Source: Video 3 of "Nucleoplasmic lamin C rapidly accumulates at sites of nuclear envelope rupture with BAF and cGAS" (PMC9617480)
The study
The authors rupture the nuclear envelope of cultured mouse embryonic fibroblasts, mostly with a 405-nm laser, and follow how the nuclear lamins and other proteins respond.

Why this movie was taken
A laser could cause more damage than mechanical force, so here a single cell is compressed with a heat-rounded glass microcapillary (about 80 µm tip in the methods) moved by a micromanipulator. Wild-type fibroblasts express mEmerald-LC (lamin C, top left) and NLS-sfCherry (top right), a nuclear-targeted protein whose escape from the nucleus reports loss of the nuclear barrier. Bottom left is bright field; bottom right is empty. Both fluorescence channels are shown in grey. Confocal imaging; the printed clock runs from 0 to about 25 min 20 s. Scale bar 10 µm. The published caption names other markers (sfGFP-DARPin-LA6, cGAS-sfCherry); the labels in the frames and the paper's supplement list are followed here. The caption's 6 s frame interval may therefore not apply.

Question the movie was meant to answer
When a cell is mechanically compressed, does the distribution of lamin C in the nucleus change, and if so when and where, relative to any change in NLS-sfCherry?

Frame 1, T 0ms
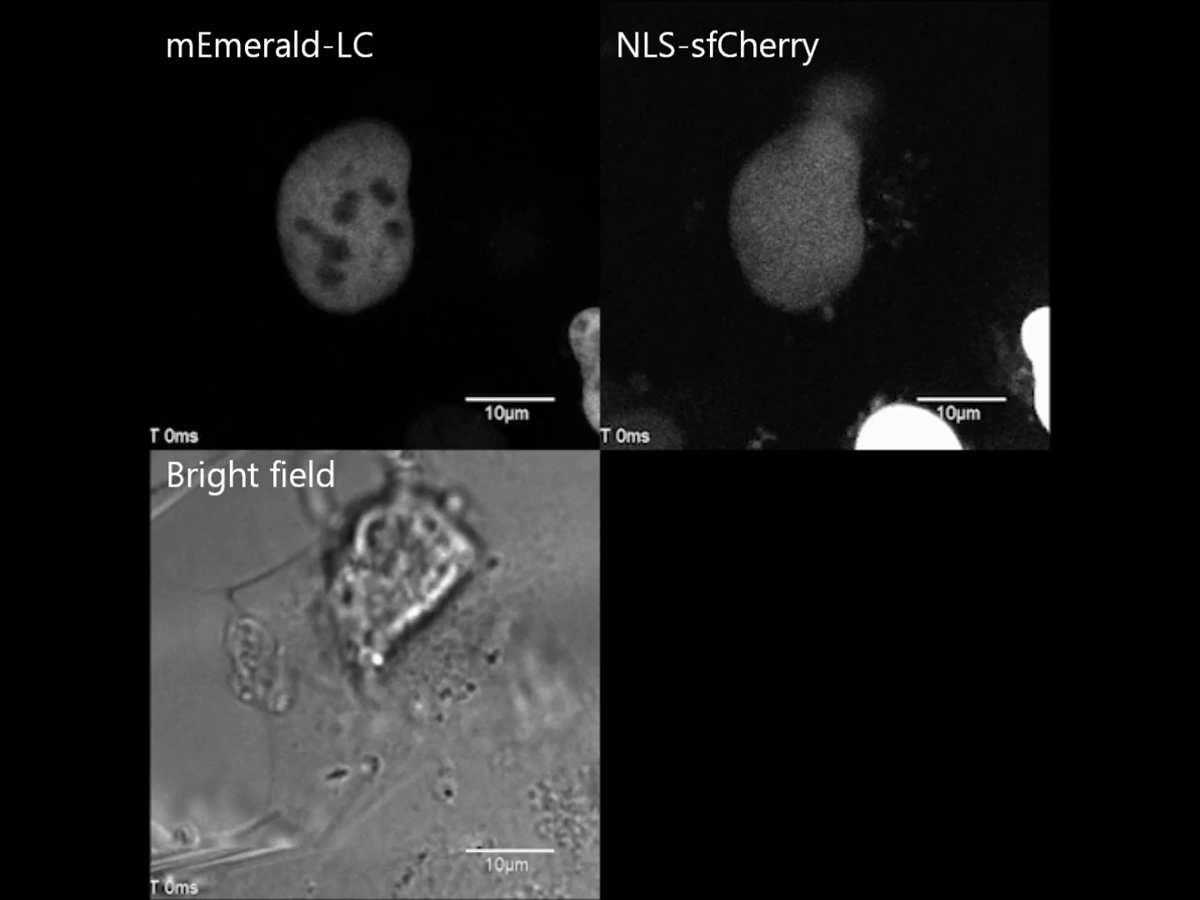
The nucleus of this fibroblast is held by an envelope of two membranes, lined by a meshwork of lamins that resists deformation. Lamin C, an A-type lamin, exists in that lamina and also as a mobile pool in the nucleoplasm. Importins continually return NLS-sfCherry to the nucleus, so it stays concentrated there only while the envelope is sealed and import works. Compression should raise tension and pressure on the envelope. If it tears, NLS-sfCherry should leak into the cytoplasm, and the experiment asks whether lamin C redistributes too, perhaps from the mobile pool to the damaged site.

At time zero the main nuclear barrier appears to hold: NLS-sfCherry fills the nucleus and the surrounding cytoplasm is nearly dark. Lamin C is spread through the nucleoplasm without a strong rim or local accumulation, and is excluded from several patches, probably nucleoli, which NLS-sfCherry enters. The nucleus is smooth, with a shallow indentation on one side.

One feature needs caution. A dim NLS-sfCherry extension at one pole lacks detectable lamin C. It could be a pre-existing lamin-poor herniation, or out-of-focus material from the refractile body overlying that region in bright field. A small NLS-positive bud sits at the opposite pole. I cannot identify the capillary here or tell whether force is already applied.

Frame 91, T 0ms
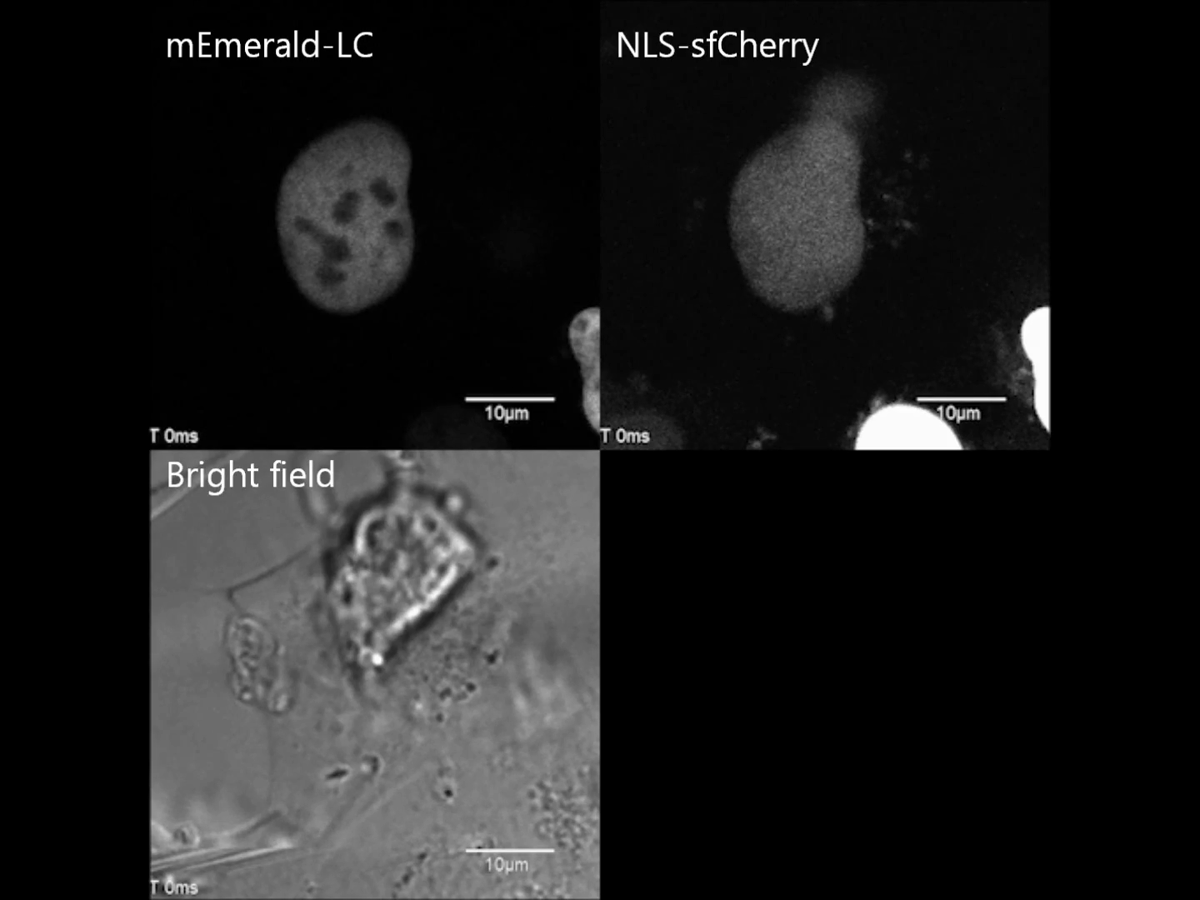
No biological time has passed. The printed clock still reads 0 ms, and the nucleus, its lamin C pattern and the surrounding cytoplasm are unchanged, so this is the starting image being held. The stillness therefore cannot show that the envelope is stable or that lamin C is immobile. In a living fibroblast, organelles and granules would be expected to jostle, yet none has moved.

The baseline stays as described: NLS-sfCherry is concentrated in the nucleus and lamin C is diffuse, with no local build-up. The dim, lamin C-poor extension at one pole also remains unresolved. If it is a herniation continuous with the nucleus, its NLS-sfCherry should probably fall along with the nuclear signal when the barrier fails; out-of-focus material from the overlying body would more likely keep its brightness.

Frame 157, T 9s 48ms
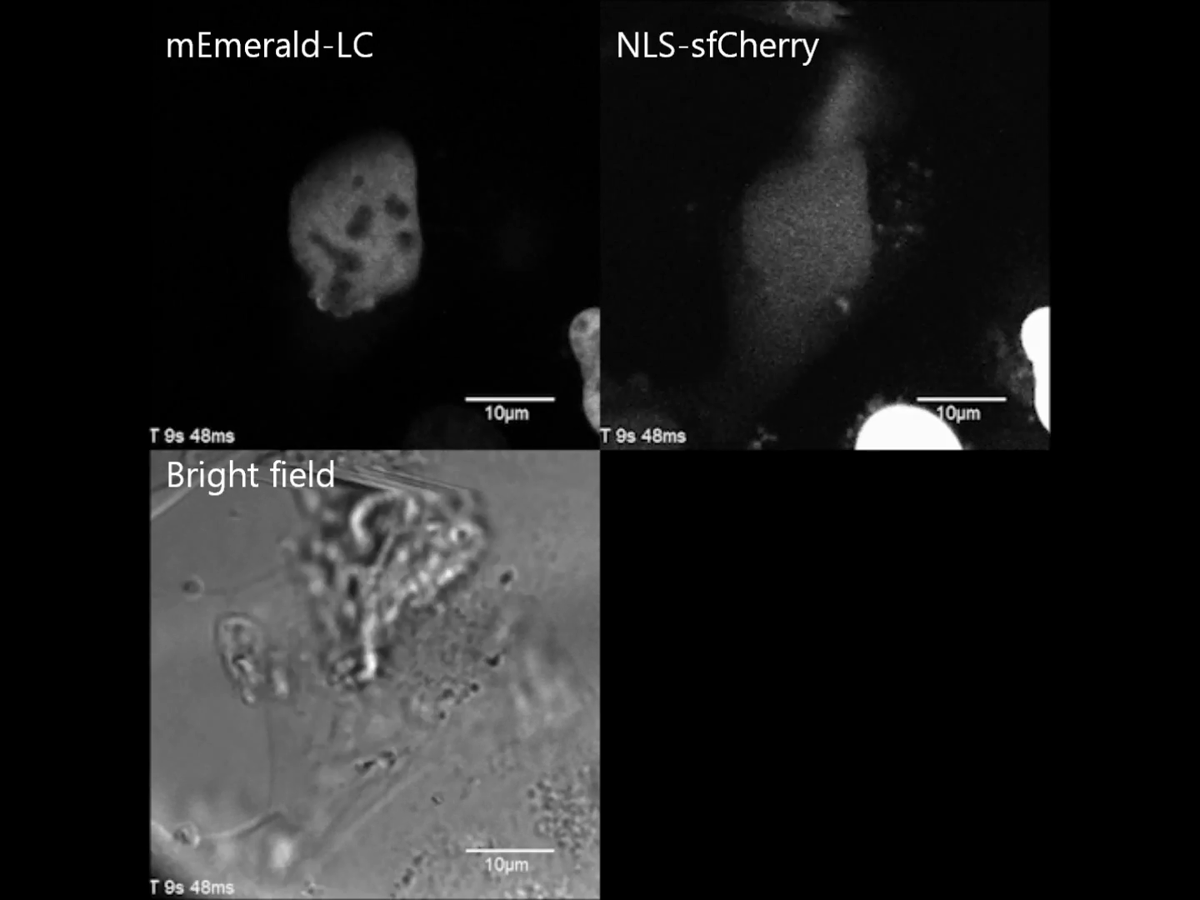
Compression has now broken the nuclear barrier. NLS-sfCherry has dimmed in the nucleus and spread into the cytoplasm as a haze fanning out from the pole opposite the dim extension, which probably places the main tear there. The refractile body has been pushed out of shape and the nucleus has shifted, its indentation flattened, so force clearly acted within these 9 s. Loss is incomplete, as NLS-sfCherry is still brighter inside.

At that same pole the once-smooth envelope is ragged, with small lamin C-rich spots along its edge. They could be the first lamin C binding at the damage, or merely crumpled lamina; growth at constant shape would favour recruitment. A very faint lamin C haze just outside suggests some of the mobile pool leaked too, though most stays nuclear. Leak and spots appear in the same interval, so their order is unresolved.

The extension stretched as the refractile body deformed and did not obviously dim with the nucleus, which weakens the herniation idea without excluding it.

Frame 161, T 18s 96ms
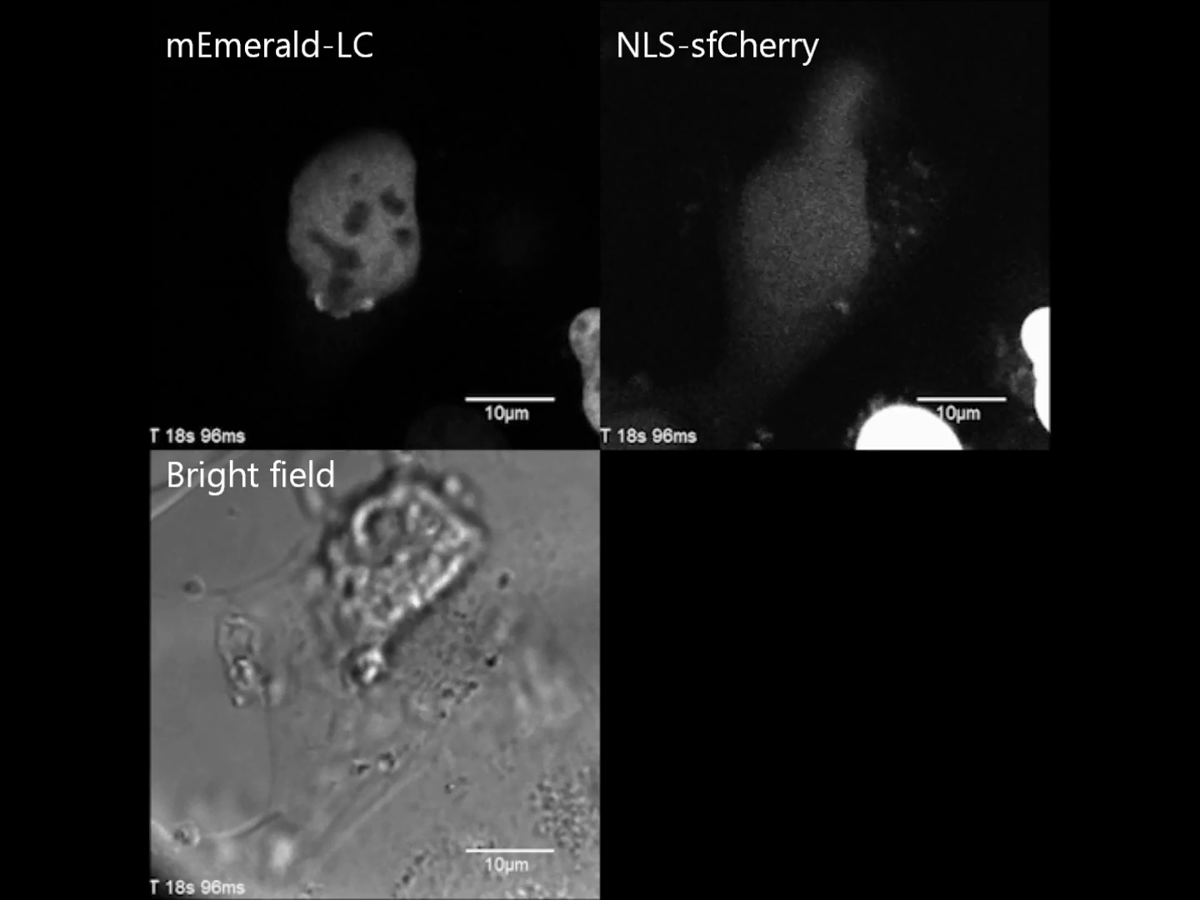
Lamin C is now building up at the damaged pole. The nuclear outline and nucleolar gaps have barely changed, yet the spots flanking the ragged edge are brighter and larger. Growth at constant shape favours recruitment over crumpled lamina, probably by diffusing nucleoplasmic lamin C binding at the lesion. The nucleoplasm looks slightly dimmer, which fits a pool being drawn on, though leakage could contribute; a neighbouring nucleus keeps its lamin C signal, so bleaching is a poorer explanation. The rest of the rim gains nothing, so the response is local.

NLS-sfCherry has fallen further in the nucleus. Its cytoplasmic haze thins slightly next to the damaged pole while it rises along the far flank, as expected if reporter is still escaping and spreading through the cell from that pole. Neighbouring nuclei are saturated for this reporter and give no bleaching control. The barrier evidently has not recovered.

The refractile body has rounded up and the sharp streaks across it have gone, so the capillary was probably withdrawn; lamin C therefore accumulates after peak force. The extension has now dimmed too, which makes a link to this cell's NLS-sfCherry pool plausible again, although its change of shape could also explain it.

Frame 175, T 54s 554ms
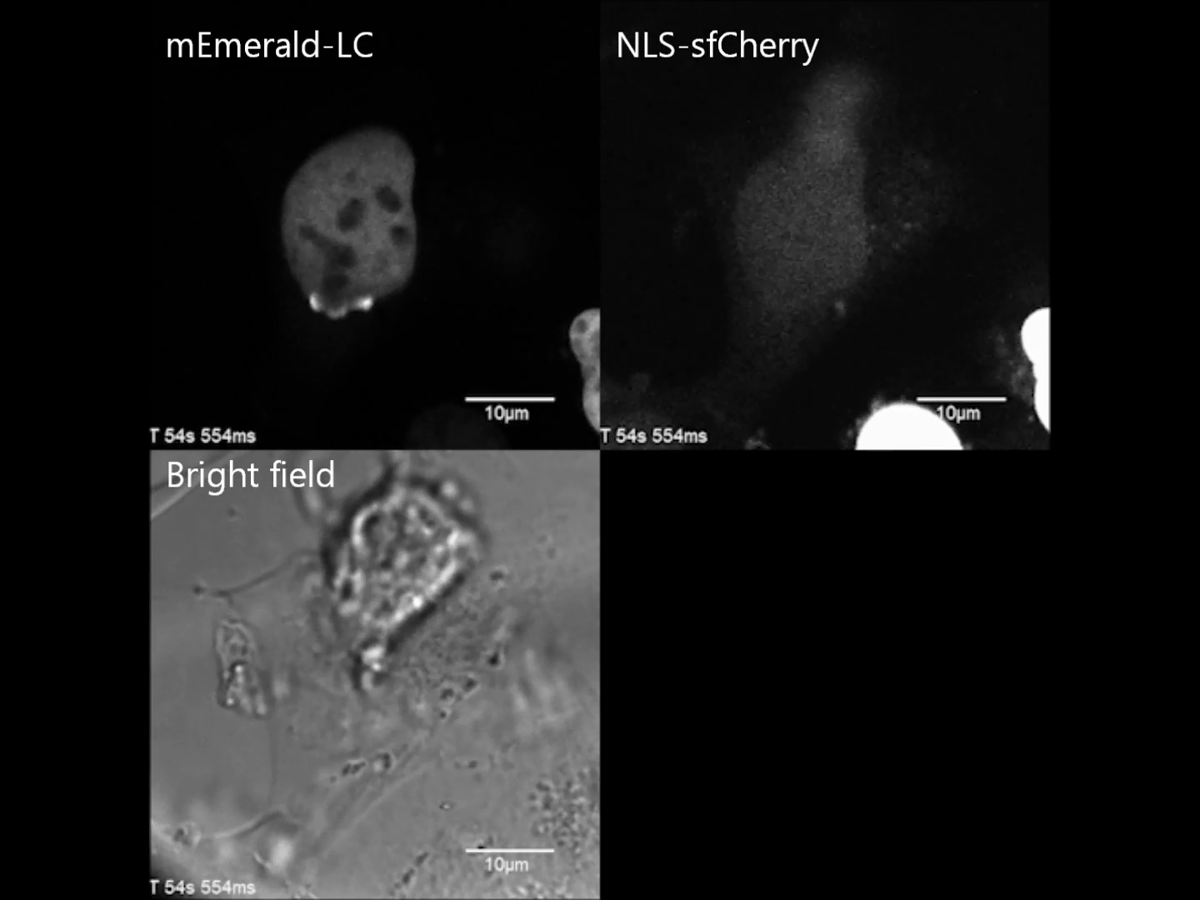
The damaged pole keeps gaining lamin C after the rupture: the two foci flanking the ragged edge brighten steadily for some 36 s without spreading along the envelope. Their fixed position suggests that lamin C is captured by something anchored at the lesion. In related work on laser ruptures, a mobile nucleoplasmic pool of A-type lamins is recruited in a BAF-dependent way (PMC8909658), but BAF is not labelled here. The thinner, scalloped edge between the foci also brightens, but more slowly, so binding is probably strongest at the flanks; one plane cannot show whether the foci belong to a ring.

The nucleoplasm dims by about a tenth as the foci grow, again consistent with a mobile source. The nuclear side near the lesion has rounded out, probably elastic recovery after release, and since the foci brighten as the contour smooths, crumpling becomes less likely.

NLS-sfCherry shows no return to the nucleus. It loses about another fifth of its nuclear signal and keeps rising along the far flank, where the nuclear boundary becomes fainter, so the breach is still open while lamin C accumulates.

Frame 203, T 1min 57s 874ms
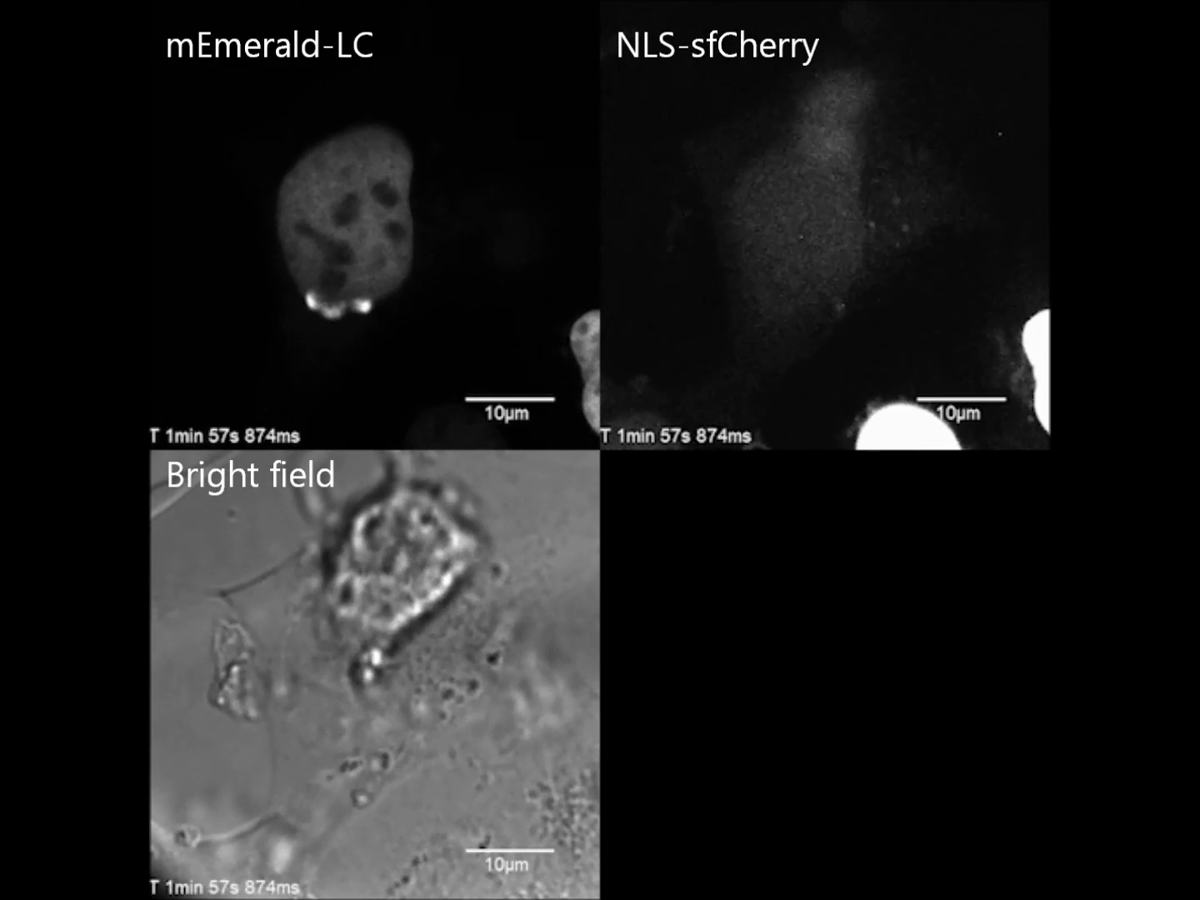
The lesion is filling from three places. Over this minute the lamin C deposit roughly doubles: the two flanking foci thicken, and the scalloped edge between them becomes a third, fast-brightening focus that starts to merge with one neighbour. A weak stretch still separates it from the other. This weakens my earlier idea of a ring around an empty gap and suggests binding sites across much of the lesion, perhaps on exposed chromatin. The deposit still does not spread along the intact rim.

The nucleoplasm keeps dimming, by about another tenth, while the neighbouring nucleus does not. Bleaching is therefore a poor explanation; loss from the mobile pool to the deposit, with some leakage into the cytoplasm, fits better.

NLS-sfCherry has fallen further and the nucleus is now only about twice as bright as the cytoplasm along its far flank, so lamin C is accumulating without visible recovery of nuclear retention. Either the gap remains open or import has not caught up. The extension is now clearly brighter than the nucleus, so a freely connected herniation is less likely than separate or overlying material.

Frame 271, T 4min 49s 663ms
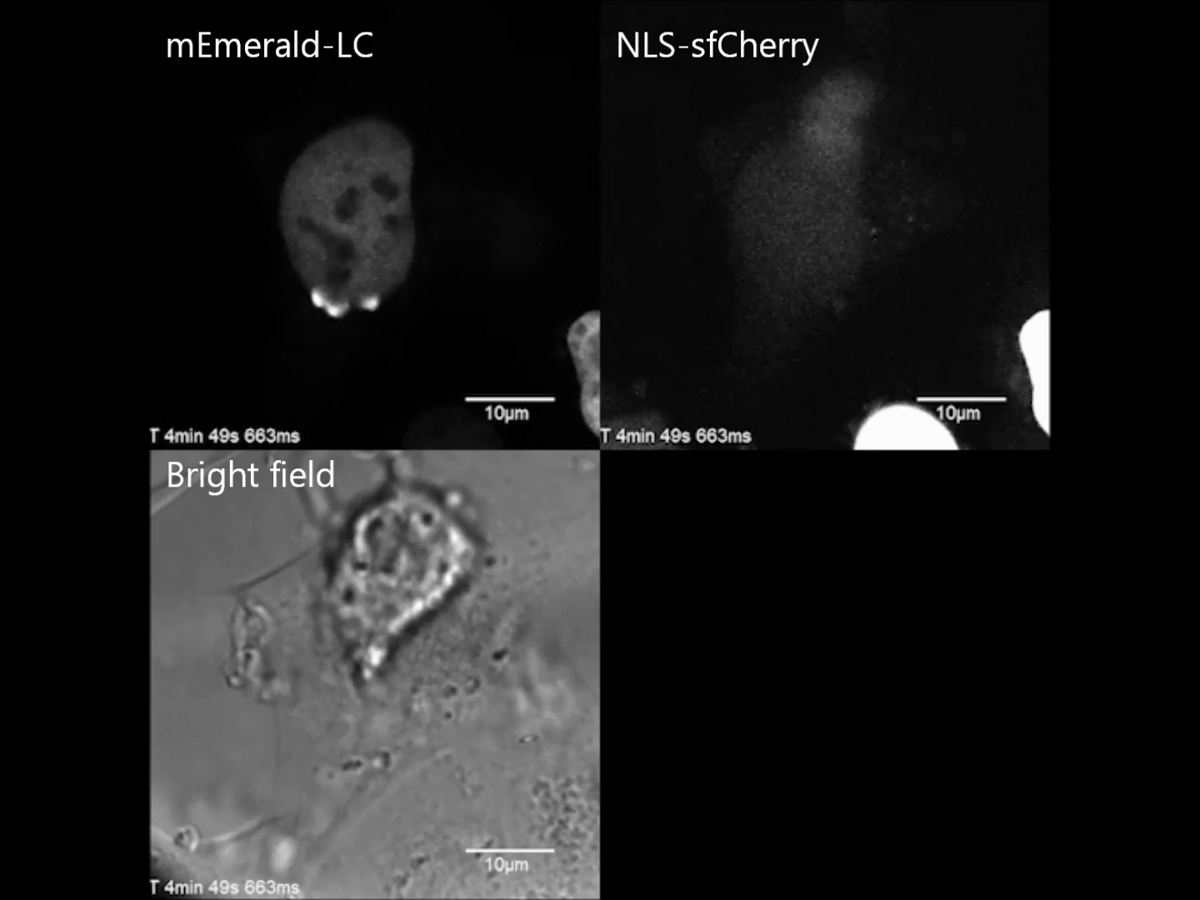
Lamin C recruitment has reached its peak and stopped. For about two more minutes the deposit goes on growing, to roughly one and a half times its earlier amount, and it is largest about 3.5 to 4 min after time zero. Most of this gain is in the middle focus, which catches up with its flanking neighbour and joins it in a thick cluster. The other focus stays separate across a weak stretch and has begun to fade. In the laser-rupture experiments lamin C also accumulates within about 3 min (PMC11645434). Binding sites at the lesion may now be filled, or lamin C may be leaving as fast as it arrives.

The nucleoplasm dims a little more and then levels off as the deposit peaks, as expected if the deposit drew on that pool. The neighbouring nucleus does not dim, so bleaching contributes little; a faint cytoplasmic lamin C haze shows that some was also lost by leakage.

NLS-sfCherry has dimmed in both nucleus and cytoplasm. Falling total signal suggests bleaching or loss from the cell, so its absolute level is a poor test of resealing. The ratio of nucleus to cytoplasm along the flank, lowest at about 3 min, has just begun to rise, which is at most a hint that retention is returning.

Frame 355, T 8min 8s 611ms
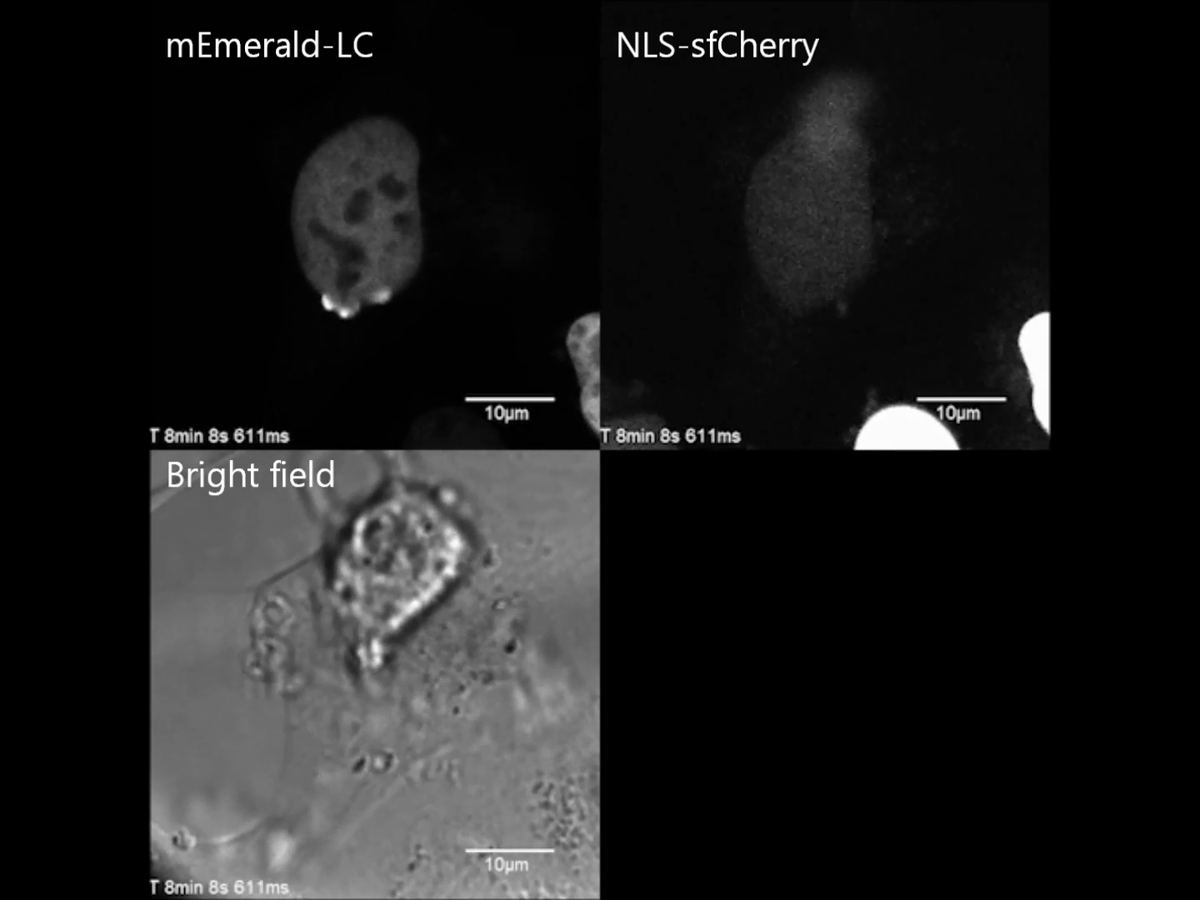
The nucleus is starting to retain its import cargo again, the first clear sign that the barrier is being restored. NLS-sfCherry in the nucleus stops falling at about 5.5 min and then rises slightly while the cytoplasmic haze fades, so the nuclear boundary emerges gradually, most clearly from about 6.5 min. Bleaching alone should dim both compartments and would not create this contrast. Importins are probably returning reporter faster than it leaks out, which suggests at least partial resealing. Retention remains far below the starting level.

Lamin C at the lesion is now declining, by some 40% over the interval: the foci dim and shrink, and the separate one fades most and flattens against the rim. At the same time the nucleoplasm brightens slightly and the leaked lamin C haze clears from the cytoplasm. Bleaching would not brighten the nucleoplasm, so some lamin C is probably leaving the lesion or being re-imported into the mobile pool, although slight refocusing could contribute. Lamin C build-up preceded visible recovery by minutes, which does not prove it caused it.

The extension stays about as bright as before while the nucleus and cytoplasm change, so it probably lies outside this cell's exchanging reporter pool.

